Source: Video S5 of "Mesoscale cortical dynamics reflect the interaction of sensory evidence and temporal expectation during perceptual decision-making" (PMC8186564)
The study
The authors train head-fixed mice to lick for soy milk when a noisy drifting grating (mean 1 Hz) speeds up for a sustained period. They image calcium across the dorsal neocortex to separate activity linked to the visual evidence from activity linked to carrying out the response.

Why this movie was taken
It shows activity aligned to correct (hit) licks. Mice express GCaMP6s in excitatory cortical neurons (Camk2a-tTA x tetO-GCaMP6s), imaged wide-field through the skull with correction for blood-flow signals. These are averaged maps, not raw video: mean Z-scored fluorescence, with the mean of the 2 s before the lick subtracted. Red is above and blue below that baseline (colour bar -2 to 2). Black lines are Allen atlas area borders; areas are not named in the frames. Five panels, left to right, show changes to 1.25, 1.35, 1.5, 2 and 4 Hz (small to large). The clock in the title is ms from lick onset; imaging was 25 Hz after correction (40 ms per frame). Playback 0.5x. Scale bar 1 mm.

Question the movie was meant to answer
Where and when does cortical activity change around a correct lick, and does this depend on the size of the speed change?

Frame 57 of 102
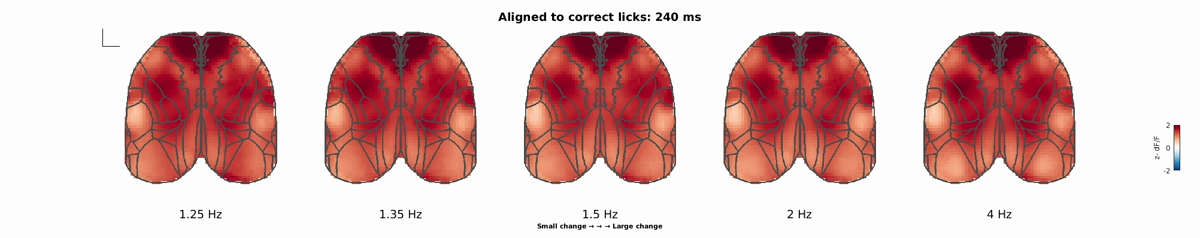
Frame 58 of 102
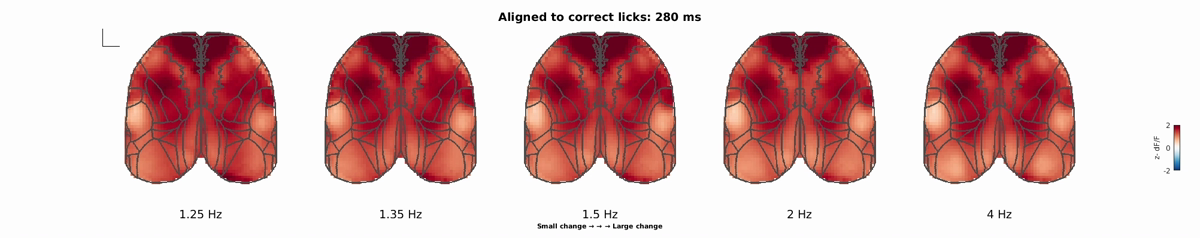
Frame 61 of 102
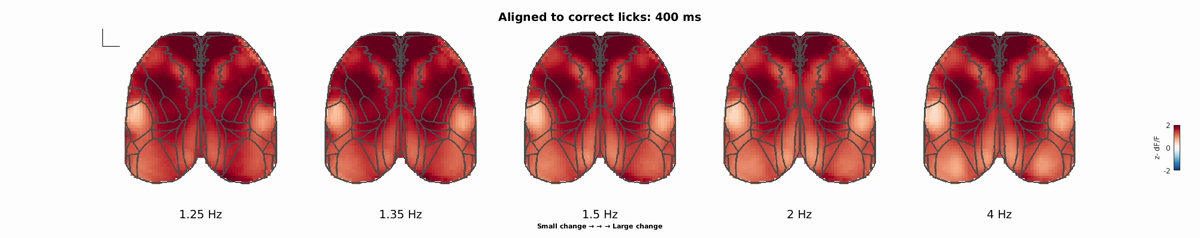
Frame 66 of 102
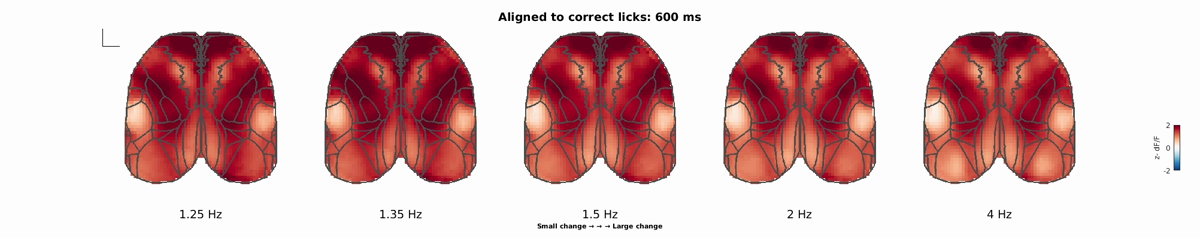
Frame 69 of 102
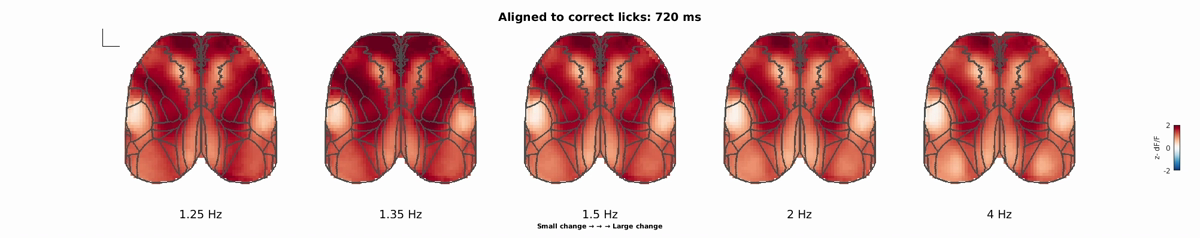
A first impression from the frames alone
A narrow motor strip and barrel cortex leave the shared surge together, and the strip ends below its quiet level. Seen: a paler channel appears between the frontal and forelimb foci by about 240-400 ms, keeps fading in both hemispheres while its neighbours are near the top of the scale, and in one hemisphere drops below its early pre-lick level by 1,640-2,040 ms. Barrel cortex is the other territory spared by the surge and is lowest in the same hemisphere. Established: whisker motor cortex lies near this border and is strongly connected with barrel cortex. Inference: whisker circuits may be disengaged, or actively suppressed, during reward consumption. This would be a spatially specific negative signal inside an otherwise widespread activation. It could instead be neck, eye or forelimb territory, or an effect of vessels and blood-flow correction.

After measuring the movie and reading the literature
Motor border strip fades first after correct licks
In averaged maps from six mice, a small patch at the border of two motor areas joins the cortex-wide surge at a correct lick but fades about a second before its neighbours in both hemispheres, ending below its pre-lick level consistently only on the left, whereas barrel (whisker-touch) cortex responds weakly and simply returns to baseline.

When a trained mouse makes a correct lick, nearly the whole dorsal cortex lights up. The first reader saw a pale channel at the border of secondary and primary motor cortex, and barrel cortex, leave this surge together, and proposed that whisker circuits disengage during drinking.

What could not be tested comes first. No whisker traces, whisker-motor maps, per-mouse maps, omitted-reward licks or GFP controls were available, so cause and identity are open. The two tests of a whisker-circuit link that I could run went against it: barrel cortex falls below its quiet level in 0 of 10 panel-hemispheres, and its post-lick course is unrelated to the strip's once the global signal is removed (r = 0.09).

The strip itself is real in these averages. A focus about 1.2 mm from the midline is the lowest frontal point in both hemispheres. It does not escape the surge: it rises to about 1.4 z at 280 ms and then ends early, at half by 840-960 ms, while lateral motor, mouth and limb cortex hold for 1.9 s or longer. The left strip ends below quiet in 5 of 5 panels, the right in only 2 of 5 and marginally. Part of the blue comes from the baseline, since quiet is already -0.1 to -0.16. The panels share the same six mice, and the region was placed at the minimum.

Barrel cortex responds least and peaks first (120 ms), then flattens near zero. Its half-decay is similar to the strip's, which explains the impression of leaving together.

The most useful control is in Fig 4C, judged by eye. At 1.04 s the pale medial strip appears in 5 of 5 hit columns; in the early-lick and no-change columns (2 of 2) the pale zone is anterolateral and medial cortex stays red. Mouth sensory cortex also lasts longer on hits. My inference is that continued drinking holds up orofacial cortex while a medial field falls out by itself. However, early licks also bring an air puff, reward on no-change trials is unclear, and both end in a broad frontal fall below baseline, so such a fall is not a mark of reward.

Published coordinates fit whisker motor cortex, but forelimb cortex overlaps and my bregma estimate is inferred. Residual blood flow is not excluded (ratio correction), although larger neighbours do not dip.

The paper plots the maps in Fig 4C; no passage I read describes the strip, and area averages hide it. Fig S5 was read by caption only. The nearest paper opened (PMC8285666) reports orofacial deactivation, a related effect. What remains new is small: the early end of a narrow motor strip, with an undershoot on one side.

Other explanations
(1) Active suppression of whisker circuits during drinking, about 12%. For: plausible location; left strip below quiet in 5 of 5 panels; barrel response weak. Against: right strip 2 of 5; barrel 0 of 10; residual r 0.09; whiskers not measured; unrewarded licks also give a frontal fall below baseline. (2) Early edge of the general post-lick frontal trough (Fig 3B, 4C, S6D), about 18%. For: the source shows such troughs, linked by the authors to reduced movement before trial start. Against: that trough is broad and anterolateral, the hit strip narrow and medial (by eye). (3) Forelimb, neck or eye field rather than whisker: overlaps the best reading and cannot be excluded. (4) Residual blood-flow signal, vessel or display, about 15%. For: correction is a 470/405 ratio; no GFP control in passages read; the undershoot is at 1-2 s, when vascular signals are expected; it is one-sided. Against: larger neighbours do not dip, the early fade is bilateral, and S3, S6 and S7 lack it by eye. Baseline subtraction does inflate the blue. The remaining few per cent are none of these.

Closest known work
Nearest for the signal: PMC8285666, Esmaeili et al. 2021 (opened in passages): wide-field and spike recordings show deactivation of orofacial cortex inside widespread activation in a licking task. Same: regional negative signal linked to what the mouse is or is not doing with its mouth. Differs: tongue/jaw cortex, before or instead of a lick; passages read do not describe a whisker-motor strip after reward. Source PMC8186564 (opened): plots this strip without describing it. PMC5798595 (opened in passages): whisker protraction map, supports location only; it cites work suggesting a wM1-like region may suppress whisking. PMC7332290 (opened in passages): rewarded trials show widespread midline and barrel activation after a vibration cue, then frontal/lateral motor. PMC6859494 (abstract only): tongue-jaw M1 encodes licking direction. Left as new: only the early end of a narrow MOs/MOp border strip after correct licks, with a left-sided undershoot.

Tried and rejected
Shared strip-barrel time course: rejected (post-lick residual r 0.09; the all-time 0.70 is no higher than strip-VISp 0.71). Bilateral fall below quiet: not supported (left 5 of 5, right 2 of 5). Barrel below quiet: 0 of 10. Saturation as cause: ALM clips, strip and barrel do not. Video S4 as test of the dip: change-aligned, so weak. Video S1 (folder other1) shows one example trial from a body/face camera and could not give whisker angle from the frames looked at; viewing it by tool failed. Six searches found no direct report; the index covers only openly licensed papers.

